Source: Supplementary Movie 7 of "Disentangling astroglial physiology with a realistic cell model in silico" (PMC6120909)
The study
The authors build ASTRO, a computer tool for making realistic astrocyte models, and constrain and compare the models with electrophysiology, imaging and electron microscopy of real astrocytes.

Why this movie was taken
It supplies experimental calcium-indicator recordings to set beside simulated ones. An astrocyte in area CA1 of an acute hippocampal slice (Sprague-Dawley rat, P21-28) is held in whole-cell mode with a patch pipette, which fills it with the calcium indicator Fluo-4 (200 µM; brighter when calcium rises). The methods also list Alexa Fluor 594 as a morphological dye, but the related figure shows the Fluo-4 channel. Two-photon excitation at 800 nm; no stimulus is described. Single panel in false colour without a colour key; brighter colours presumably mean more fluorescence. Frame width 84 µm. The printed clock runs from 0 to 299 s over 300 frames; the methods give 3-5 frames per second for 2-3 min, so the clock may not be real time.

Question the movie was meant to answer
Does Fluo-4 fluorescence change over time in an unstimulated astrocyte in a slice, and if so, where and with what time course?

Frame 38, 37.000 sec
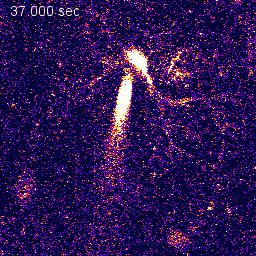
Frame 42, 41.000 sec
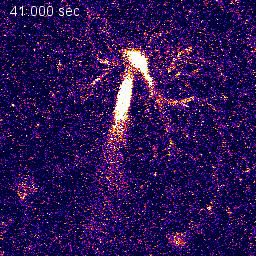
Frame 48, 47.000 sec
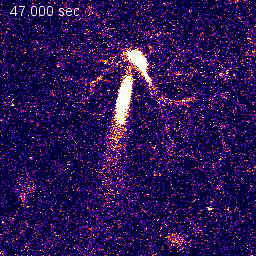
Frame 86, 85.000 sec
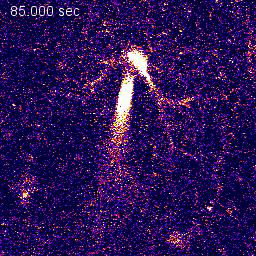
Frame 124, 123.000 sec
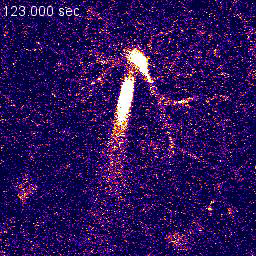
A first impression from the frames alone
A two-part hotspot fires repeatedly, and the order of its two parts changes. The notes record strong episodes at 37, 158-160, 212, 231-234 and 257 s. The two parts start together at 37 s, the cluster lights alone at 153 s, the curve leads at 158 s, the curve lights with little cluster signal at 212 s, and the cluster leads at 231 s. The contact sheets show the same geometry at 37, 160-162, 212-213 and 222-223 s. A single process drifting through focus should not reproduce two parts in changing order. Inference: two weakly coupled excitable sources, each able to fire alone or recruit the other, perhaps separate clusters of stores or mitochondria.

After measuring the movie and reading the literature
Neighbouring astrocyte twigs swap which fires first
In one resting astrocyte, two neighbouring fine structures a few micrometres apart brightened with calcium in seven measured episodes: three in one part only and four in both, of which the curved twig led two (one weakly), the cluster led one, and one started together.

What cannot be tested comes first. There is no second dye channel, no drug and no second slice recording, so the cause of these signals is open. The pattern rests on one site in one cell.

Astrocytes show small calcium rises in fine branches without any stimulus. A recurring hotspot may be one source or several. Here a curved twig and a small cluster with a side arm lie about 4-7 µm apart. Seven episodes were measured. The arm fires alone twice (143 and 153, the second with a faint rise in the curve) and the curve fires alone once (257). In the four joint episodes, both start together once (37), the curve leads twice (158 firmly; 212 with only a weak, late spot), and the cluster leads once (231). The two firm, opposite leads survive 12 of 12 combinations of mask and intensity measure. Simulated simultaneous starts rarely produce them. The 158 lead is the weaker: a slow rise gives P 0.04, and cross-correlation of whole parts allows zero lag. Image shifts around episodes are about a tenth of a pixel.

The parts are not independent. They correlate at 0.66 against a limit of 0.22, and at 0.51 against 0.28 when the three largest joint episodes are removed. Onsets coincide in three of five cases (P 0.017).

So separate, partly coupled sites is a fair reading, at about even odds. The first reader's 'two' may be too few. That one part recruits the other is inference. A shared trigger or hidden parent branch remains a strong rival: other sites of the cell were active around 162-165 and 213-220, and the paper mentions no neuronal blocker. No bright link crosses the gap at 160-164. Stores or mitochondria cannot be judged. None of three other branch pairs shows a clear swap.

The paper places ROI 6 on the cluster and nothing on the curve, and its traces cover roughly frames 99-200. Three cluster events are therefore already plotted, but not the order of the parts. Its model uses stochastic clusters 1-5 µm apart, and Supplementary Fig. 12 shows two simulated branches firing in turn, so alternation is within the authors' framework. Arizono and colleagues report that events start at nodes and stay local or pass to neighbours. What is left is one example of neighbours that change leader, worth checking in the authors' raw dual-channel data.

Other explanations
1. Shared drive (synaptic, neuromodulatory, or an out-of-plane parent branch) reaching the parts with variable delay: about 38%. For: zero lag at 37; other sites active around 158-165 and 212-220; curve weakly tracks a distant left patch (r 0.18, P 0.04); no neuronal blocker is mentioned in the paper (TTX, NBQX, picrotoxin, 'blocker': no match). Against: correlation with ROI 5, the distal branch and the far-right twig over the whole movie is inside the null (r -0.07 to 0.10).
2. One in-plane source with a passing wave: under 3%. Against: opposite lags and one-part events.
3. Focus, motion or display artefact: about 2%. Against: shifts about 0.1 px, parts dissociate. For, weakly: main process up 11% at 37.
4. The swap is photon noise: about 4%. Against; 158 is the weaker half (P up to 0.04; cross-correlation interval includes 0).
5. Two cells: about 3%. One pipette fills the cell and astrocyte territories overlap little (established knowledge), but the join to the soma is not visible.

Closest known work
PMC7170846 (Arizono 2020; opened), nearest: spontaneous calcium events start at nodes in fine astrocyte processes; 59% stay in one node, others involve neighbouring shafts and nodes; among non-confined events 84% had a clear first node; sequential outside activation is left open. Same: solo and shared local events, ordered onset, same two explanations. Differs: nodes about 1 µm apart, organotypic slices, GCaMP6s. Left as new: one pair of sites whose leader changes between episodes; no such statement found in the passages read, full text not read through.
PMC4632942 (opened): recurrent hotspots in single astrocytes, persisting in TTX; no order reported in passages read.
PMC10013067 (opened): node-shaft model where neighbours affect each other.
PMC6284150 (opened): coupled-compartment model.
PMC8533159 (opened): review, mitochondria and TRPA1 as sources.
PMC11089000 (opened): compartments mostly uncoordinated; soma-ward spread.
PMC6726244 (search hit only, not opened): simulation in fine processes.

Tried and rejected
Channel-sum intensity is not monotone in this false colour, so it served only for first maps; tests were redone in luminance, approximate Fire code, green and red, with the same order. Approximate Fire inversion has a large residual (median 20). Order switching in 3 other branch pairs: none. Continuous spread across the gap: seen only at 37-39 (z 7.6-7.7), not at 160-164. My earlier claim that the lower curve followed the cluster at 158 is withdrawn: its onset is 159-162 by method. My earlier statement that the main process never rises with the site is corrected (11% at 37). Smaller bumps (spot near 72, arm at 44) were not analysed as episodes. Searches for two-site or direction-switching events found no match; open-access titles and abstracts only.

